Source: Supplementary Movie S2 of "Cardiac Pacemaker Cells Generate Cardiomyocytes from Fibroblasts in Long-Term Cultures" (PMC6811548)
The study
The authors isolate sinoatrial node cells (SANCs, the pacemaker cells of the heart) from adult guinea pigs with collagenase and elastase, plate the suspension at relatively low density, and follow the culture for up to 3 weeks. The starting suspension also contains atrial myocytes; fibroblast-like cells are also seen in the cultures.

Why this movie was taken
It is part of the basic description of the SANC cultures at later times. The text cites it alongside still images from 2 and 3 weeks of culture; the exact age of this dish is not stated. It appears to be a single grey-scale phase-contrast view of living cells, with no fluorescent marker and no drug treatment mentioned. Videos of this type were recorded on an inverted phase-contrast microscope with a digital video recorder. The frames carry no clock, labels or scale bar, so the real frame interval and scale are unknown, and individual cell types are not marked.

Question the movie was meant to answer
What do the cells in a long-term SANC culture look like, and is there any movement in the field, where, and with what pattern over time?

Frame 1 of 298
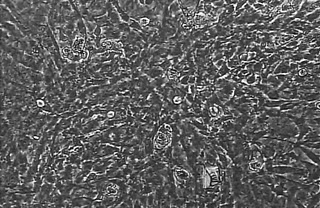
Sinoatrial node cells are the heart's pacemakers. They have no stable resting potential: between beats, HCN "funny" current, calcium currents and sodium-calcium exchange driven by calcium release from the sarcoplasmic reticulum depolarise the membrane until L-type calcium channels fire. The resulting calcium rise engages their sparse myofilaments, so a spontaneous action potential can show up in phase contrast as a small twitch. Where gap junctions join neighbours, pacemakers can entrain each other and drive atrial myocytes, while fibroblasts are mechanical and sometimes weak electrical partners. The movie asks whether cells from a dissociated node still move after long culture, and whether they do so singly or together.

Here the cells have formed a nearly confluent, flattened layer, well beyond a sparse fresh plating, which probably reflects spreading plus fibroblast proliferation. Long, thin processes run in parallel streams toward the margins, as fibroblast-like cells typically align, whereas the middle is a denser mesh without clear borders. On this layer sit small, rounded, refractile cells, probably loosely attached or dying, some clustered, and a larger granular oval body that could be a rounded myocyte or a cell aggregate. Shape alone cannot identify the pacemakers, and one still frame cannot show beating.

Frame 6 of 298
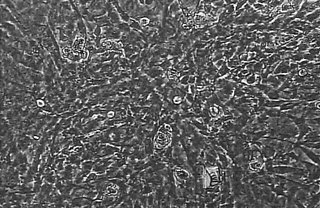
The culture is coming to rest. The central mesh still creeps by a tiny, fading amount, about one hundredth of the oval body's width at most, while the aligned fibroblast-like cells and the rounded refractile cells hold their shape and position. No cell starts to shorten. A smooth decay like this is what the tail of a contraction would leave if cells had twitched just before recording began: calcium returns to the sarcoplasmic reticulum, crossbridges detach, and the stretched matrix and neighbours recoil last. That is probable rather than certain, because the first frames of a compressed video can also settle slightly.

The quiet does not argue against pacemaking. A pacemaker or atrial cell shortens only while its calcium is high, and between beats the membrane drifts slowly toward threshold without visible movement. If the frames were recorded near normal video rate, which is a guess, five frames would cover only a fraction of a second and could easily fall within one such pause.

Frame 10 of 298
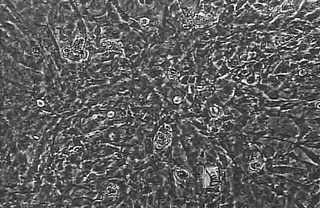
The layer is now mechanically quiet: across these four further frames no cell shortens, and the rounded cells, the clustered refractile cells and the fine processes running between them keep their positions to within frame-to-frame flicker. The faint creep of the mesh has faded out, so if it was the tail of a contraction, that contraction is now complete and calcium in the contractile cells is back near its resting level.

The rounded cells are uncertain witnesses, since one resting on a contracting patch should be carried along, while one attached over passive cells could stay still through a beat. Here, though, the mesh itself is still, so no shared twitch passes through the field. This does not separate a diastolic pause from cells that do not contract at all, and weak calcium transients in poorly myofibrillar pacemaker cells could pass unseen without a calcium dye. With the frame interval unknown, the quiet stretch cannot be turned into a beat interval.

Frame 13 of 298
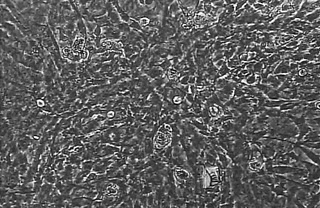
The sheet begins to contract. After staying still through frame 12, the mesh moves in a consistent way at frame 13: the cells on both sides of the ring-shaped rounded cell shift toward it, and the large oval body starts to move away from the ring-shaped cell, toward the mesh on its other side. The shifts are small, at most about 3% of the oval body's width, but many neighbouring cells share them, and the central refractile cell and the stream of aligned cells around the refractile cluster stay put. Flicker would not give each region its own shared direction.

This fits the start of an excitation-driven twitch: an action potential opens L-type calcium channels, calcium from the sarcoplasmic reticulum adds to the rise, and myofilaments begin to shorten. The tissue around the ring-shaped cell and near the oval body is already further along than the mesh beyond the oval body. Whether the cells spring back must still be seen, and the movement does not show which cell fired first.

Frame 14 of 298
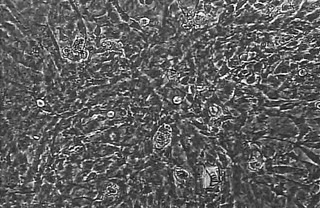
The sheet is contracting strongly, and this single step carries it through most of its shortening so far. The cells around the ring-shaped cell draw together, the granular cell above the refractile cell is pulled toward the refractile cell, and the oval body moves with the mesh beside it, which gathers around a second centre on the side of the oval body away from the ring-shaped cell. The largest shifts reach about 7% of the oval body's width. The texture changes in the mesh are therefore mostly cells being carried, not a refresh of the image.

The central refractile cell lies between the two gathering regions and barely moves, either because opposing pulls balance there or because it rests on passive cells. Calcium is presumably high throughout the contractile cells at this moment. Separate regions shortening together would fit electrical coupling through gap junctions, which spreads the action potential faster than the muscle shortens, but one region dragging a shared sheet could explain part of it.

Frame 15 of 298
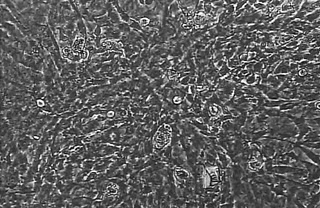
The contraction reaches its peak. The same cells continue in the same directions as in the previous step but move less, so shortening is slowing as crossbridge force comes into balance with the stretched matrix and neighbours. The mesh around the ring-shaped cell, the granular cell above the refractile cell and the tissue on both sides of the oval body are all at or near their furthest displacement, close to a tenth of the oval body's width where the pull is strongest and about 4% for the oval body itself.

From first movement to peak takes only about three frames. Cardiac myocytes generally need tens of milliseconds or more to reach peak shortening, so this would be plausible near video rate, which remains a guess. The refractile cell and the aligned cells around the refractile cluster remain still, which shows that the whole dish or stage has not moved and that some of the layer is passive or firmly anchored. A return of the same cells along the same paths should follow as calcium is removed.

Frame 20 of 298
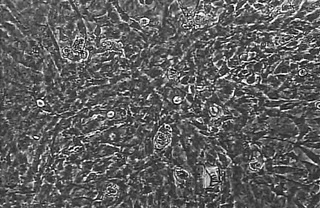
The sheet relaxes. It stays near full contraction for about one more frame, then its cells slide back along the paths they came by, so that about a quarter of the displacement remains at the end. The oval body, the granular cell above the refractile cell and the mesh around the ring-shaped cell all take part, while the refractile cell stays where it was throughout.

This recoil is what separates a twitch from a one-way change in the image. In cardiac cells, relaxation follows as SERCA pumps calcium back into the sarcoplasmic reticulum and sodium-calcium exchange removes the rest; the elastic sheet probably helps to restore resting length. The return is slower than the shortening, which took about three frames, and it is not uniform: the tissue near the oval body is nearly back while the cells around the ring-shaped cell lag. The lag could mean slower calcium removal there, or simply that this patch is held longer by its neighbours. One complete cycle establishes contraction but not yet a rhythm.

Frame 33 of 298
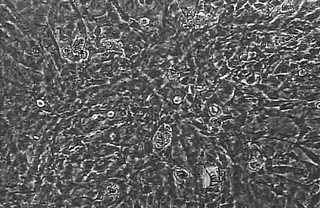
The sheet finishes relaxing, pauses, and then contracts a second time. The last of the displacement fades over about five frames, the cells lie still until frame 31, and between frames 31 and 33 the mesh around the ring-shaped cell and the mesh on both sides of the oval body gather again, with the oval body and the granular cell on the far side of the ring-shaped cell carried along. The cells follow the same directions as in the first twitch, and the refractile cell again barely moves.

A quiet diastole followed by a sudden, stereotyped contraction fits a spontaneous action potential that raises calcium in coupled myocytes, with passive neighbours dragged along. During the pause the pacemaker membrane would be drifting toward threshold through funny current, calcium currents and sodium-calcium exchange, none of which moves the cell. The two onsets lie about 19 frames apart. Two beats cannot establish a rhythm, but they show that the same cells are activated in the same way each time.

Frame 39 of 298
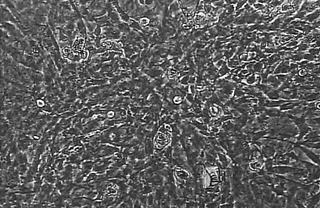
The sheet peaks in its second twitch and relaxes. Its cells reach full displacement at frames 34 to 35, matching the first twitch closely, and then slide back so that about a quarter of the movement remains by frame 39. The granular cell above the refractile cell regains its crisp striping as it returns, and the oval body and its surrounding mesh are nearly home. The cells around the ring-shaped cell still hold almost half of their displacement, the same patch that lagged before, so this local slowness is repeatable.

In cardiac cells, relaxation follows as SERCA returns calcium to the sarcoplasmic reticulum and sodium-calcium exchange extrudes the rest. Elastic recoil of attached fibroblasts and matrix probably helps restore the layer. The patch that lags could contain cells with slower calcium removal, or lie where several neighbours still pull; movement alone cannot tell these apart. Equal size in the two beats suggests that calcium release recovered fully in the pause between them.

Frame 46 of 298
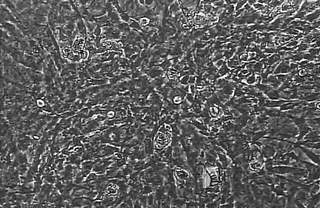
The sheet completes its second relaxation and returns to rest. Over these frames the remaining quarter of the displacement fades smoothly to nothing, quickly at first and then slowly, as the mesh around the ring-shaped cell and beside the oval body settles into the arrangement it had before the beat. The fine processes near the refractile cell shift a little around frame 42 as part of this settling; no patch reverses direction and no new contraction begins.

The slow last part of the return probably reflects the final removal of calcium and the viscous recoil of matrix and passive cells, rather than fresh force. That the layer comes back to the same shape shows that the twitch leaves no lasting shortening or slippage of attachments. If the cells are pacemaker-driven, the membrane is now in diastolic depolarisation, which is electrically active but mechanically silent, and the next beat would be due about 19 frames after the last onset.

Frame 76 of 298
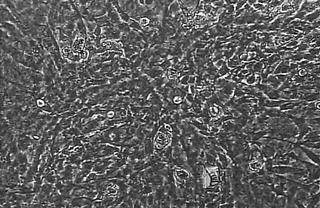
The sheet beats twice more, and the timing is now clearly rhythmic. It contracts at about frame 50 and again at about frame 68, reaching full displacement two frames later each time, with the same cells moving in the same directions: those around the ring-shaped cell draw together, and those around the oval body gather on its far side. Counting the first two beats, the intervals are about 18.7, 17.5 and 17.7 frames. The refractile cell stays still in both, while the oval body moves by about 4% of its width, so the force extends well beyond the fine processes beside the refractile cell.

Regular pauses broken by abrupt twitches suit diastolic depolarisation in a pacemaker driving coupled myocytes. Each twitch takes about two frames to rise and roughly eight more to fall away, so the layer spends only about half of each cycle at rest and is still finishing its relaxation at frame 76. Between beats it returns to the arrangement of frame 46, with no lasting remodelling.

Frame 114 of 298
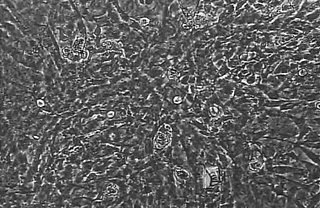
The sheet keeps beating, with contractions at about frames 87 and 106. Both repeat the earlier pattern: the mesh draws together around the ring-shaped cell and, separately, beside the oval body, the granular cell above the refractile cell is pulled along and loses its crisp striping, and the refractile cell lies still between the two gathering regions. The intervals, about 19.0 and 19.4 frames, are slightly longer than the two before them, so the pacing is steady but not clock-like.

The second beat is fully developed at frames 107 to 109 and fades over the next several frames, with a small remainder still visible at frame 114. Its quick rise and slower fall are typical of a cardiac twitch, in which calcium enters the myofilament space faster than SERCA and sodium-calcium exchange clear it. Small changes in interval are normal in pacemaker cells, where channel gating and local calcium releases vary from beat to beat. Between beats the layer returns to its earlier arrangement, without visible spreading, detachment or contracture.

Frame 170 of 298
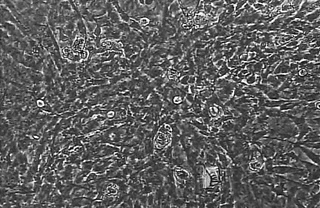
The sheet beats three more times, at about frames 125, 144 and 162, and its resting arrangement does not change. The intervals are about 19.2, 18.6 and 17.9 frames, so the rhythm quickens slightly again. Each twitch reaches the same size, and the same cells take part: the mesh around the ring-shaped cell, the mesh beside and beyond the oval body, and the granular cell above the refractile cell. The refractile cell and the aligned cells around the refractile cluster stay still, so the beating area has neither grown nor shrunk. At frame 170 the last twitch is nearly, but not quite, relaxed.

Equal twitches at nearly equal intervals suggest that membrane currents and calcium stores reset fully after each beat. At near video rate, still a guess, this would be roughly 80 to 100 beats per minute; freshly isolated single guinea pig pacemaker cells recorded at 36 degrees fired about every 457 ms, near 130 per minute [PMC4062511]. The movement does not identify which cell leads.

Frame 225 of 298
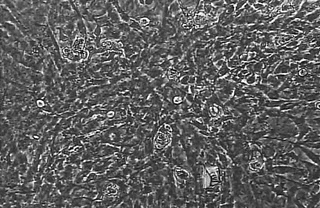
The sheet beats at about frames 180, 199 and 217, again with unchanged size, place and resting arrangement. The intervals are about 18.0, 18.9 and 18.4 frames. In the last beat the cells around the ring-shaped cell and beside the oval body are fully drawn together at frames 219 to 220, are half relaxed by about 222, and keep a fifth of their displacement at frame 225. The refractile cell and the aligned cells around the refractile cluster still do not take part.

Intervals that wander by about a frame around a steady mean are what a biological oscillator gives, whereas a fixed video refresh would repeat exactly and would not carry neighbouring cells inward and back. In single guinea pig pacemaker cells the cycle length varies by about 2% from beat to beat [PMC4062511], so modest wandering is expected. The constancy of the twitch suggests that calcium removal and reloading of the stores keep pace with the rhythm. No wider recruitment, fatigue or build-up of resting tension is visible.

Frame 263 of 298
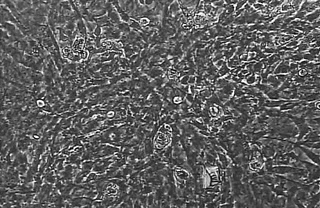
The sheet contracts at about frames 235 and 254 on its established rhythm, with intervals of about 18.4 and 19.0 frames, and between beats returns to the state it had before. In the second beat the cells around the ring-shaped cell and beside the oval body are fully drawn together at frames 256 to 257, half relaxed by about 260, and nearly home by frame 263. The oval body is carried to and fro with its neighbours, while the refractile cell moves no more than flicker.

The repeated return to one resting shape, with no added spread, drift or sustained shortening, suggests that each calcium rise is fully cleared before the next. Two gathering regions with a still patch between them would fit clusters of myocytes separated by passive, fibroblast-like cells, but the same picture could arise if one continuous contractile band were anchored unevenly. A voltage or calcium recording would be needed to show where excitation starts and whether the still cells are electrically active.

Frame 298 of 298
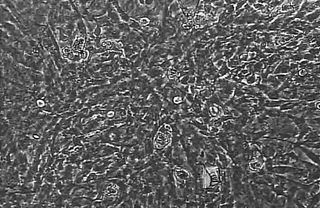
The sheet contracts at about frames 273 and 291, keeping its rhythm to the end of the movie. The last beat is fully developed at frame 293 and about a quarter of its displacement remains at frame 298, so the movie ends during relaxation. The same cells take part as in the first beat, with the same directions, and twitch size has stayed within a few per cent throughout, so there is no fatigue, recruitment or lasting shortening.

Sixteen contractions give fifteen intervals of 17.5 to 19.4 frames, averaging 18.5. That steadiness suits a pacemaker driving coupled contractile cells within a layer that also holds still, passive areas. The beats do not visibly remodel the layer; only the refractile cell and a few other small rounded bodies slowly change their bright inner pattern, as loosely held cells might if they turned a little. Which cells lead, and how far the electrical signal reaches beyond the moving areas, stays unresolved without voltage or calcium recording.

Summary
Pacemaker cells depolarise spontaneously between beats. When they fire, the calcium rise can shorten them and any myocytes coupled to them. Here a nearly confluent culture, probably a mix of myocytes and fibroblast-like cells, beats on the spot without visible remodelling. It contracts 16 times, with onsets near frames 14, 32, 50, 68, 87, 106, 125, 144, 162, 180, 199, 217, 235, 254, 273 and 291. The intervals are 17.5 to 19.4 frames (mean 18.5). Each twitch rises in about two frames, stays above half its height for about five, and takes about ten to rise and almost fully fade. A faint fading movement in the first frames is probably the tail of an earlier beat.

The movement is widespread but patchy. The cells draw together around the ring-shaped cell and, separately, on the side of the oval body away from it, by up to about a tenth of the oval body's width. The oval body and many granular cells are carried along. The central refractile cell between these regions, and the aligned cells around the refractile cluster, stay almost still. Shared directions, full return and still areas in the same frames rule out stage movement or a compression refresh as the main cause.

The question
The movie answers this well for appearance and movement. It shows a dense layer of flattened cells, aligned processes at the margins, rounded refractile cells and granular bodies. Roughly half of the field shifts measurably with every beat, in the same places, in the same directions and to nearly the same extent from first to last. The movie cannot show which cells are pacemakers, which moving cells pull and which are pulled, or, without a known frame interval, the absolute rate.

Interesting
First, distant regions beat together, one to one, in all 16 contractions. The mesh beyond the oval body lags the mesh beside the ring-shaped cell by about 0.3 frame in every beat. A small patch at the edge of the view leads by about half a frame, so the source may lie outside the field. This could be excitation spreading through gap junctions, or one group pulling a shared sheet. I am sure of the synchrony and fairly sure of the lag, but not of its cause. Fast calcium imaging with a gap-junction blocker, then with a myosin inhibitor, would separate these.

Second, the intervals vary by about 3% with no overall trend. Separate regions give almost identical intervals, so reading error is too small to explain this, although uneven frame timing in the recording could. It is near the 2% beat-to-beat variation of single guinea pig pacemaker cells [PMC4062511]. In those cells ivabradine raised the variability by about half while ryanodine did not change it significantly, so the same drugs with a voltage dye would test whether the cultured cells keep that control.

Third, twitch duration differs by place: at half height it lasts about 4.3 frames at the oval body and 6.6 around the ring-shaped cell, repeatably. This may reflect slower calcium removal there, or mechanical delay from neighbours. I am sure of the difference but not of the cause. Calcium imaging of the same patches, followed by HCN4, troponin and vimentin staining of the dish, would show which cells generate force and which only follow.

